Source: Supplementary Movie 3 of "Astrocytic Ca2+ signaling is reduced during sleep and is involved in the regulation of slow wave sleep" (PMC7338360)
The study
The authors use two-photon microscopy through a cranial window to image calcium in astrocytes and neurons of layer 2/3 barrel cortex in head-fixed, unanaesthetised mice on a running wheel, while recording brain rhythms, muscle activity and behaviour.

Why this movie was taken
The paper cites Movies 3 and 4 together as representative wakefulness and sleep trials; by that order this should be the wakefulness trial, probably in a wild-type mouse, but the file's caption does not say so. Top left: infrared camera view of the mouse. Bottom left: GFAP-GCaMP6f (green), calcium sensor in astrocytes. Bottom right: SYN-jRGECO1a (magenta), calcium sensor in neurons. Top right: merge. Both sensors brighten when calcium rises. Images were acquired at 30 Hz; the movie appears sped up. The clock runs from 00:00:00 to 03:38:44, most likely minutes:seconds:hundredths (about 3.6 min). Scale bar 100 µm.

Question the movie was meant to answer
How do astrocyte and neuron calcium signals vary over time and space, and how do they relate to what the mouse is doing?

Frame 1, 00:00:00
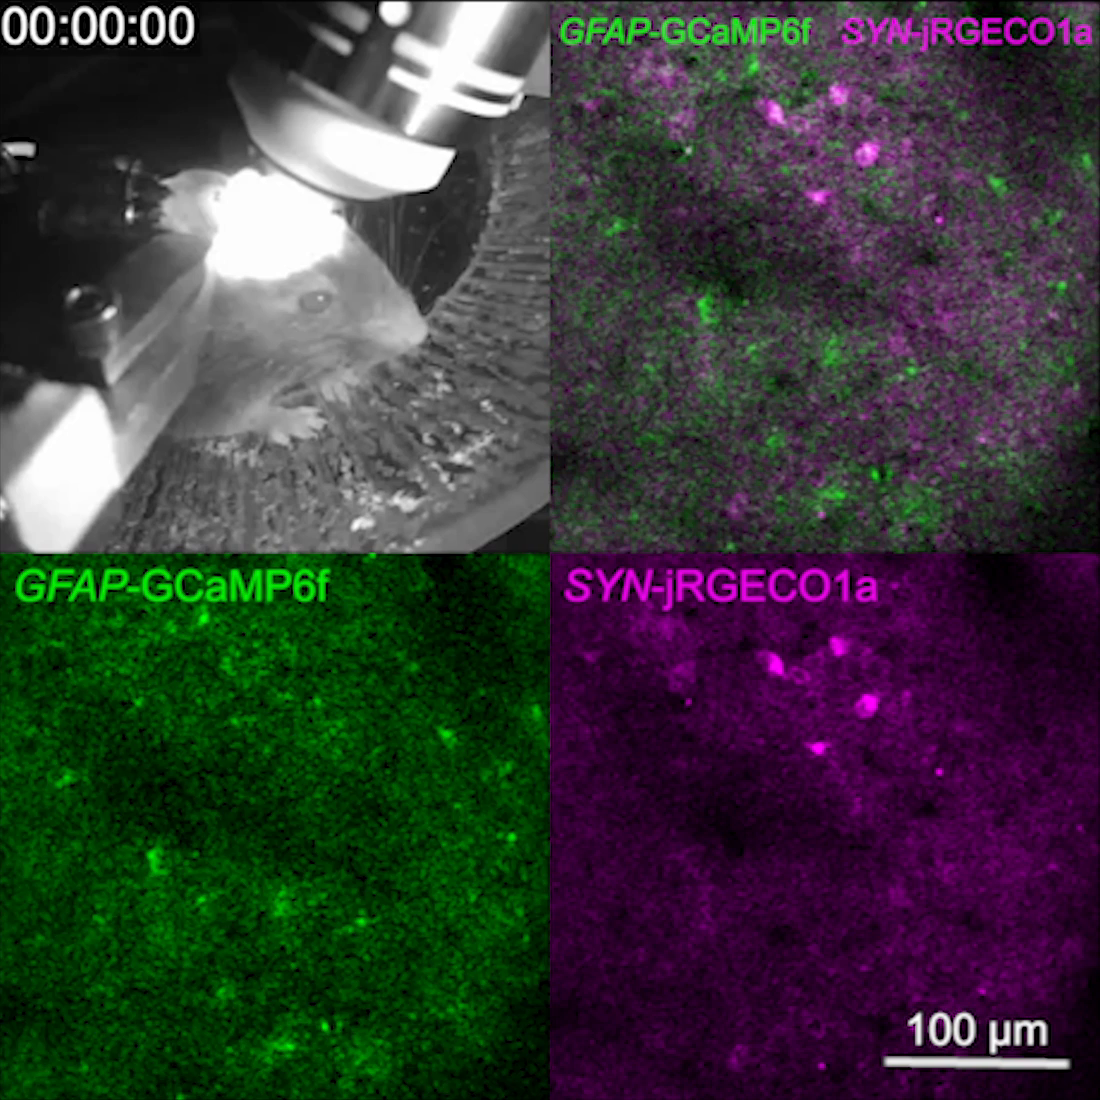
Layer 2/3 of barrel cortex processes whisker input through neurons embedded in a mesh of astrocytes, whose fine processes contact synapses and whose endfeet wrap vessels. Neuronal calcium enters mainly through voltage-gated channels during spiking, so jRGECO1a reports firing within fractions of a second. Astrocytes barely spike electrically; in other work, much of their calcium, especially in the soma, comes from internal stores through IP3 receptors, driven by transmitters such as noradrenaline, and it rises over seconds. Arousal and locomotion release noradrenaline widely, so the recording can ask whether astrocytes follow local neurons, the animal's behavioural state, or both.

At the start the mouse sits on the wheel with its eye open and forepaws down, which fits wakefulness, although one still cannot show whether it is moving. The astrocyte network looks near baseline: GCaMP6f is low across the neuropil, with only scattered spots a few micrometres to about 15 µm across, probably parts of somata, processes or endfeet with locally raised calcium or more sensor. Among the neurons, four compact cell bodies stand out in jRGECO1a above a dim neuropil and a few faint, ring-like somata. They may be firing or simply carry more sensor; only changes over time can tell.

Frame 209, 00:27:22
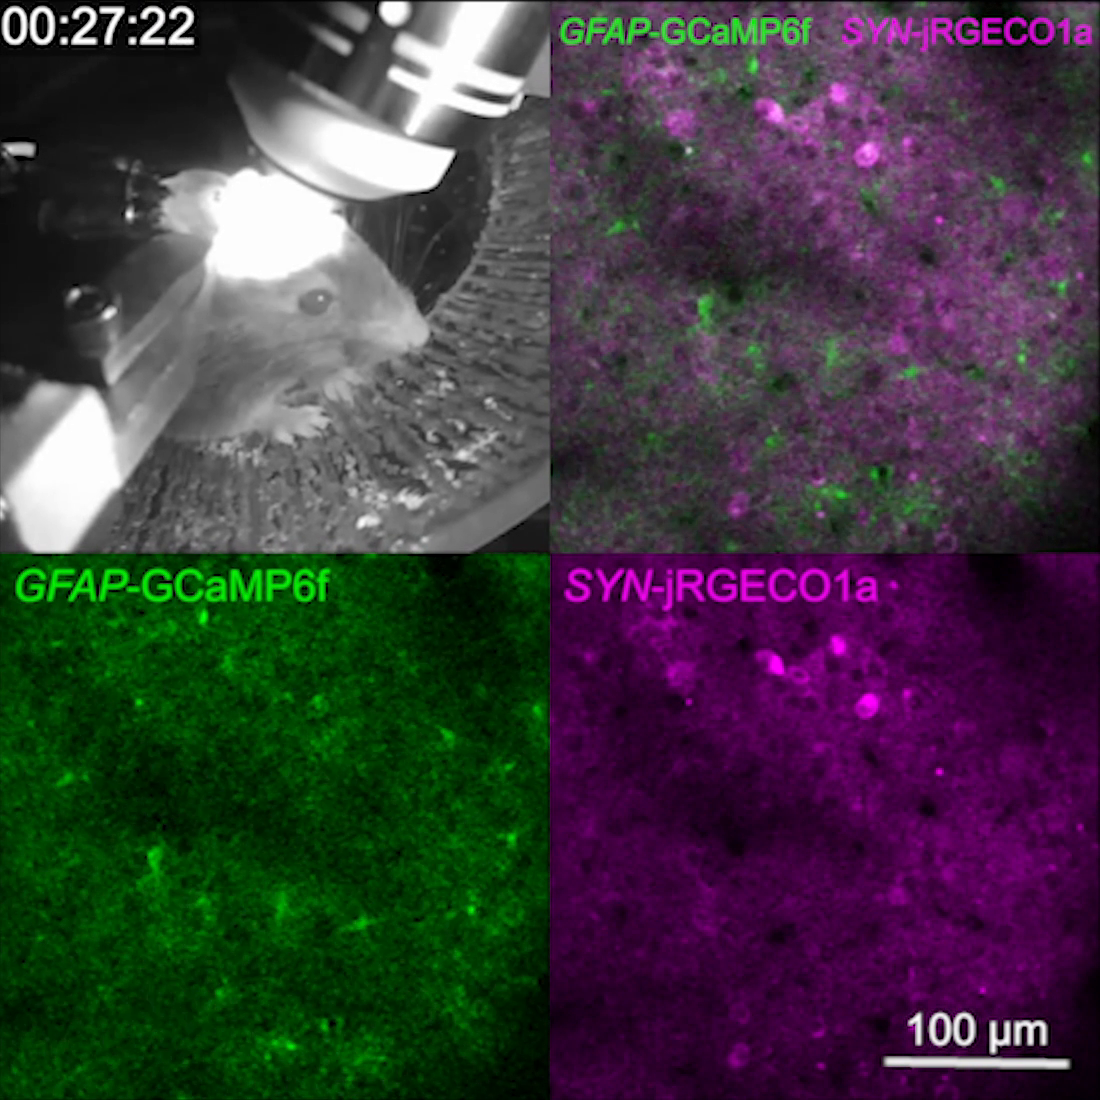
The neurons fire singly and in brief shared surges while the astrocyte network stays quiet. The lowest and smallest of the four compact somata loses its jRGECO1a signal within the first 5 s, flares again near 14 s, then fades within about 3 s, as expected for a neuron firing intermittent bursts. Two other, fainter somata flash one after the other near 15 s. The other three compact somata remain bright throughout, which fits high sensor content or lasting raised calcium better than isolated bursts.

The neuropil brightens in jRGECO1a briefly near 6-7 s, together with ring-like somata beside the bright trio, and again for longer near 27 s. Many dendrites and axons are probably active together, perhaps through shared sensory or arousal-related input. A focus shift is less likely, because cells keep their positions and GCaMP6f hardly changes.

The mouse sits awake with its eye open but makes short steps near 5, 9 and 17-19 s that rock the wheel slightly. The astrocytes keep the same local spots after each, so single-neuron bursts, the first neuropil surge and steps of about a second are not enough to recruit the network here. A slower astrocyte response to the 27 s surge could still follow.

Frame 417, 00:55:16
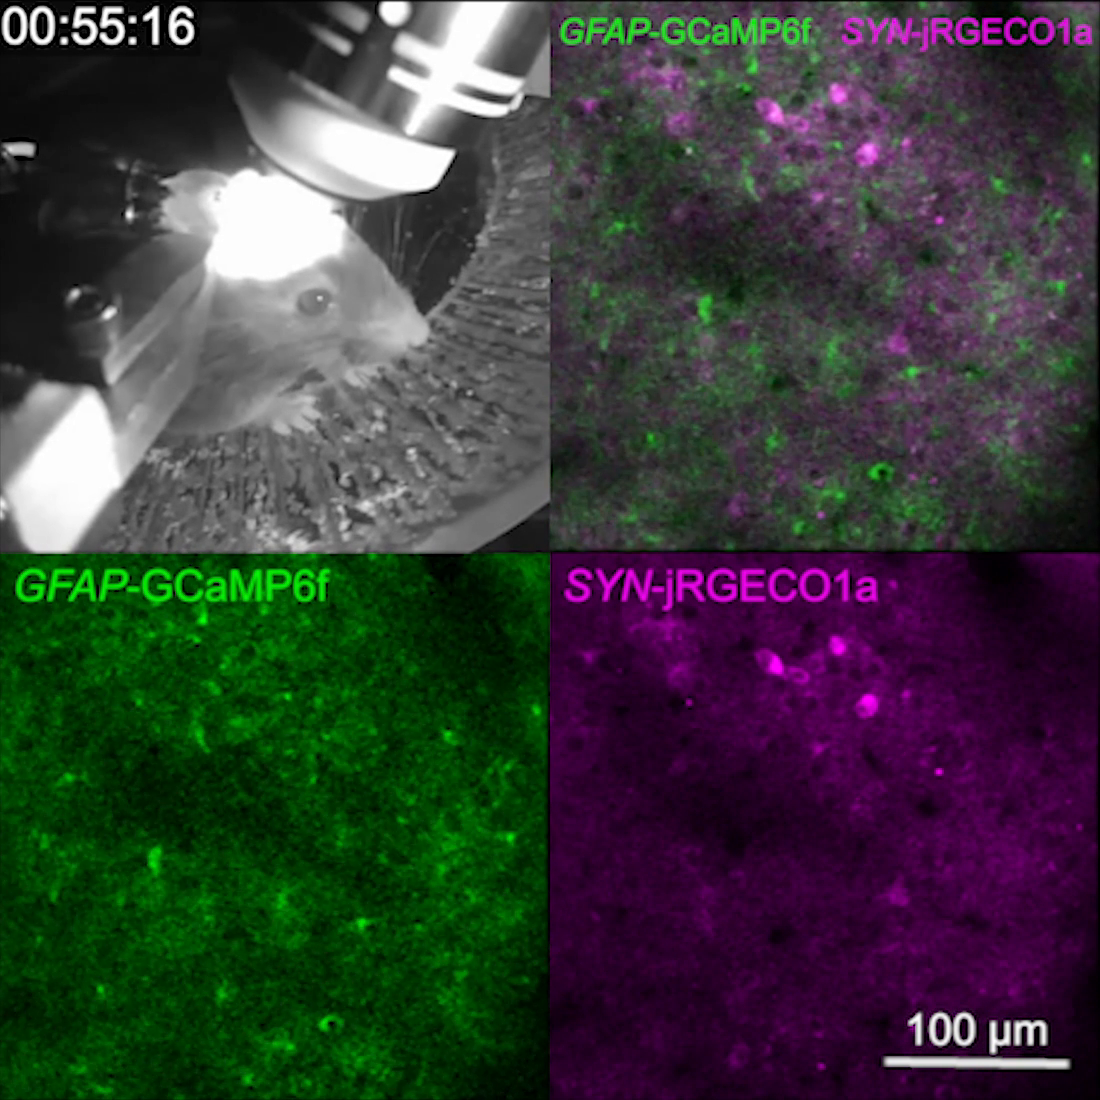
The astrocyte network begins to respond just as the mouse shifts from near stillness to movement. Until about 52 s the mouse only shifts slightly, apart from one short step near 43 s, and the astrocytes keep the same sparse spots. From 52 s it walks in steps that turn the wheel, and within about 1.5 s GCaMP6f rises modestly at scattered sites covering about a fifth of the field, including a new curved process and a ring-like profile, possibly a soma or an endfoot around a vessel. The tissue does not slide sideways, though a small change of depth could add to the rise.

The neuronal neuropil brightening at 27 s fades by 32 s. jRGECO1a then surges again near 36 and 41 s, and most strongly near 50 s, about 2 s before the walk, and is low again at 55 s. The earlier surges are followed by no comparable astrocyte rise, which argues against local neuronal activity alone recruiting the network. Noradrenaline released with arousal and movement is the likelier trigger, acting through IP3-dependent store release, but the movie does not measure it. The three bright somata persist, and the small fourth one fires again near 45 s.

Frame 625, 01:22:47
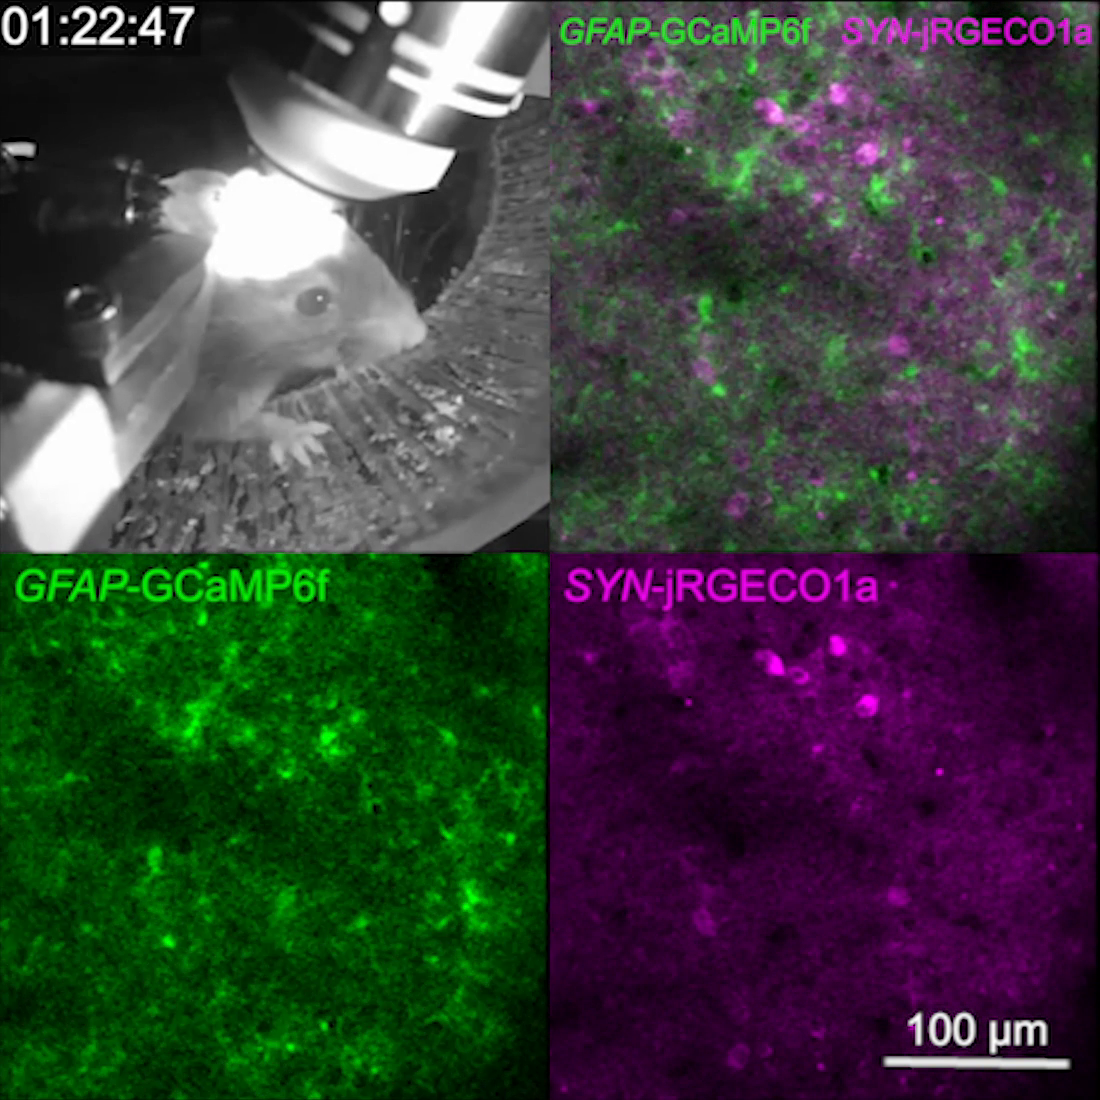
The astrocytes give their strongest calcium response so far, across many cells, while the mouse walks. The rise that began at 52 s lasts as long as the stepping does and fades by about 59 s, soon after the wheel stops at 57 s. A second bout of stepping, from 62.5 to 65.7 s, brings scattered rises in about a tenth of the field. The brightest, a 30-40 µm stretch of one astrocyte bordering a dark unlabelled profile, peaks near 64 s and is gone by about 69 s. The network then stays quiet while the mouse moves only briefly.

From 78.4 s the mouse walks for more than 4 s, turning the wheel back and forth so that it ends close to where it started. GCaMP6f climbs from about 79 s, and by 82 s it is raised in about half the field and high in several separate patches, probably somata and branched processes of different astrocytes. At 77-78 s, just before the wheel moves, jRGECO1a surges in the upper soma cluster and neuropil, then falls back. Neurons thus lead the astrocytes, but earlier neuropil surges without movement recruited none, whereas each sustained bout of stepping has. Arousal, perhaps through noradrenaline, may drive both populations, with slower store release delaying the astrocytes. Neuronal somata hold position, so a focal shift is at most a small contribution.

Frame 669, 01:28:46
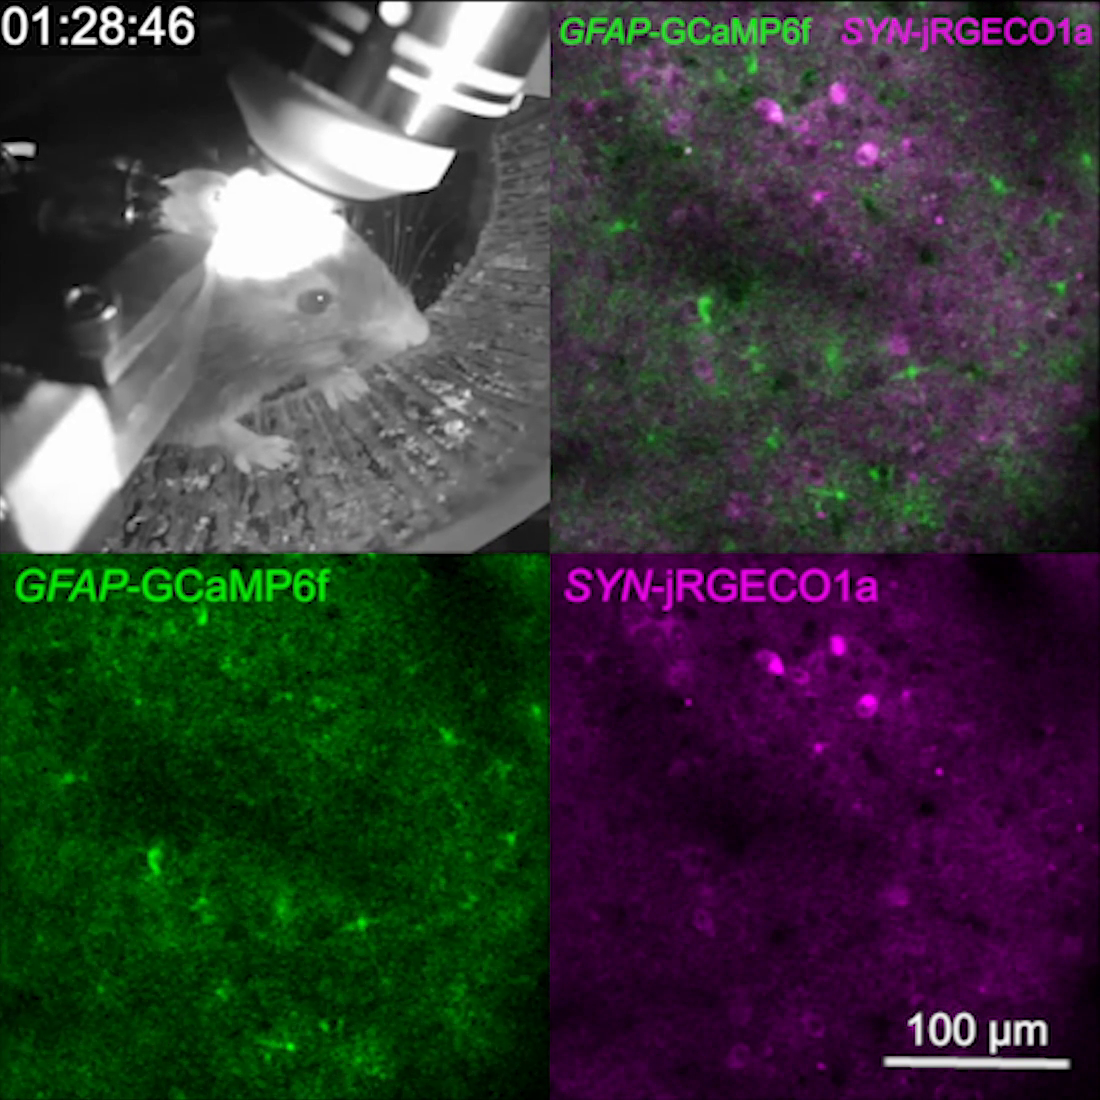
The astrocytes are clearing the calcium from their multicellular response, and the network is back near baseline within about 5 s. Recovery is staggered: GCaMP6f falls in most patches by about 84 s, while one cell-sized patch below the bright neurons holds on, shrinks to a thin process and fades by about 86 s. Each astrocyte therefore seems to end its own signal, probably as IP3 falls, its receptors close and pumps return calcium to the stores or export it. The persistent spots keep their shape and place, which makes a focal shift a weaker explanation for the earlier rise.

The mouse ends its walk at about 83 s and then only shifts its forepaws until about 85 s, rocking the wheel slightly, before it settles. Astrocyte calcium falls as the walking stops, and these small shifts do not sustain it; a brief arousal signal now ending is plausible but unmeasured. Among the neurons, one ring-like soma beside the upper cluster dims, while the three bright somata persist and the neuropil shows no new surge.

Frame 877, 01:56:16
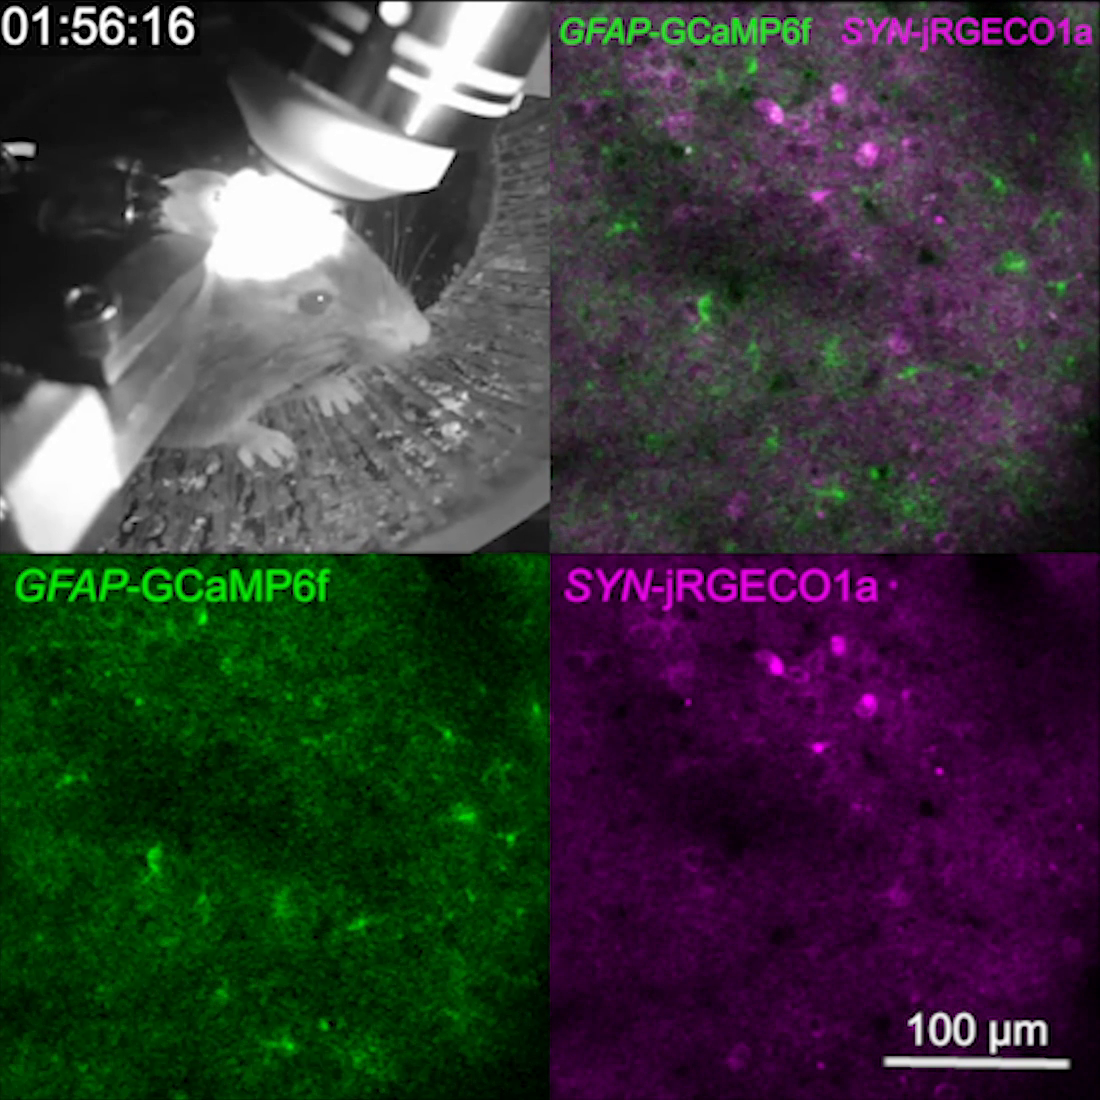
The astrocytes stay near baseline for most of these 27 s and then produce one local calcium rise. Until about 112 s GCaMP6f keeps to the same persistent spots. A new patch about 10-15 µm across, probably a soma or thick process of one astrocyte, then brightens gradually from about 113 s and is still climbing at 116 s, while the others stay quiet. This is probably local store release in one cell; nothing here shows what triggered it.

The neuronal neuropil brightens moderately in jRGECO1a near 94 s and again near 100, 107 and 113 s, each time without a network-wide astrocyte rise. That strengthens the case that neuropil activity alone does not recruit the network. At 115-116 s the small tapered neuron below the bright trio, the fourth bright cell of the opening, fires another burst with the same abrupt rise as before, which is activity and not a change of focus.

The mouse shuffles its forepaws at 92-96 s and near 104 s, rocking the wheel by small amounts without recruiting the astrocytes. It blinks near 93 and 96 s and keeps its eye narrowed until about 100 s, then opens it again, which fits quiet wakefulness with probably weak arousal drive.

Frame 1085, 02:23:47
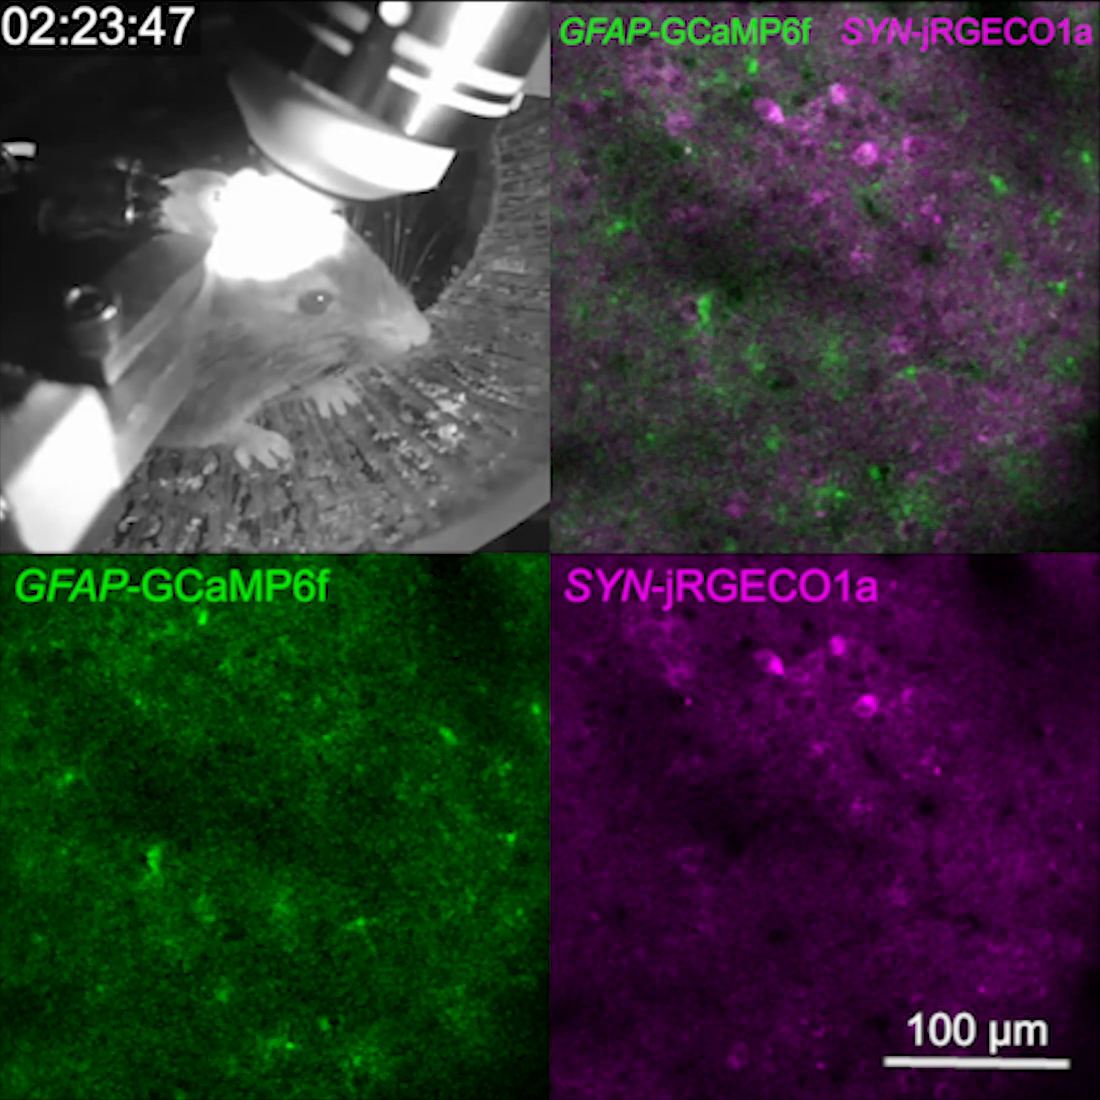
The astrocyte network stays near baseline, with calcium rises confined to single cells or processes. The patch that was brightening at 116 s peaks near 118 s, loses more than half of its GCaMP6f rise over the next 2 s, then lingers at a lower level until about 126 s, without recruiting its neighbours. Its whole rise and fall takes more than 12 s, whereas a thin process beside the persistent lower patches brightens near 130 s and is gone within about 3 s. Such contained events fit local store release or calcium entry that stays too weak to spread, though their triggers are not visible.

Neurons also act both together and individually. The neuropil surges in jRGECO1a near 127 s without movement and without an astrocyte response. The tapered profile dims by 121 s, and one soma well below the bright trio flares abruptly at 131 s and fades over about 6 s, probably a short burst of firing. No astrocyte rise follows around it by 144 s. The mouse keeps its eye open and, apart from one small shuffle near 119 s, its posture and wheel unchanged, so quiet wakefulness, perhaps with low noradrenaline, remains the best explanation for the lack of a network response.

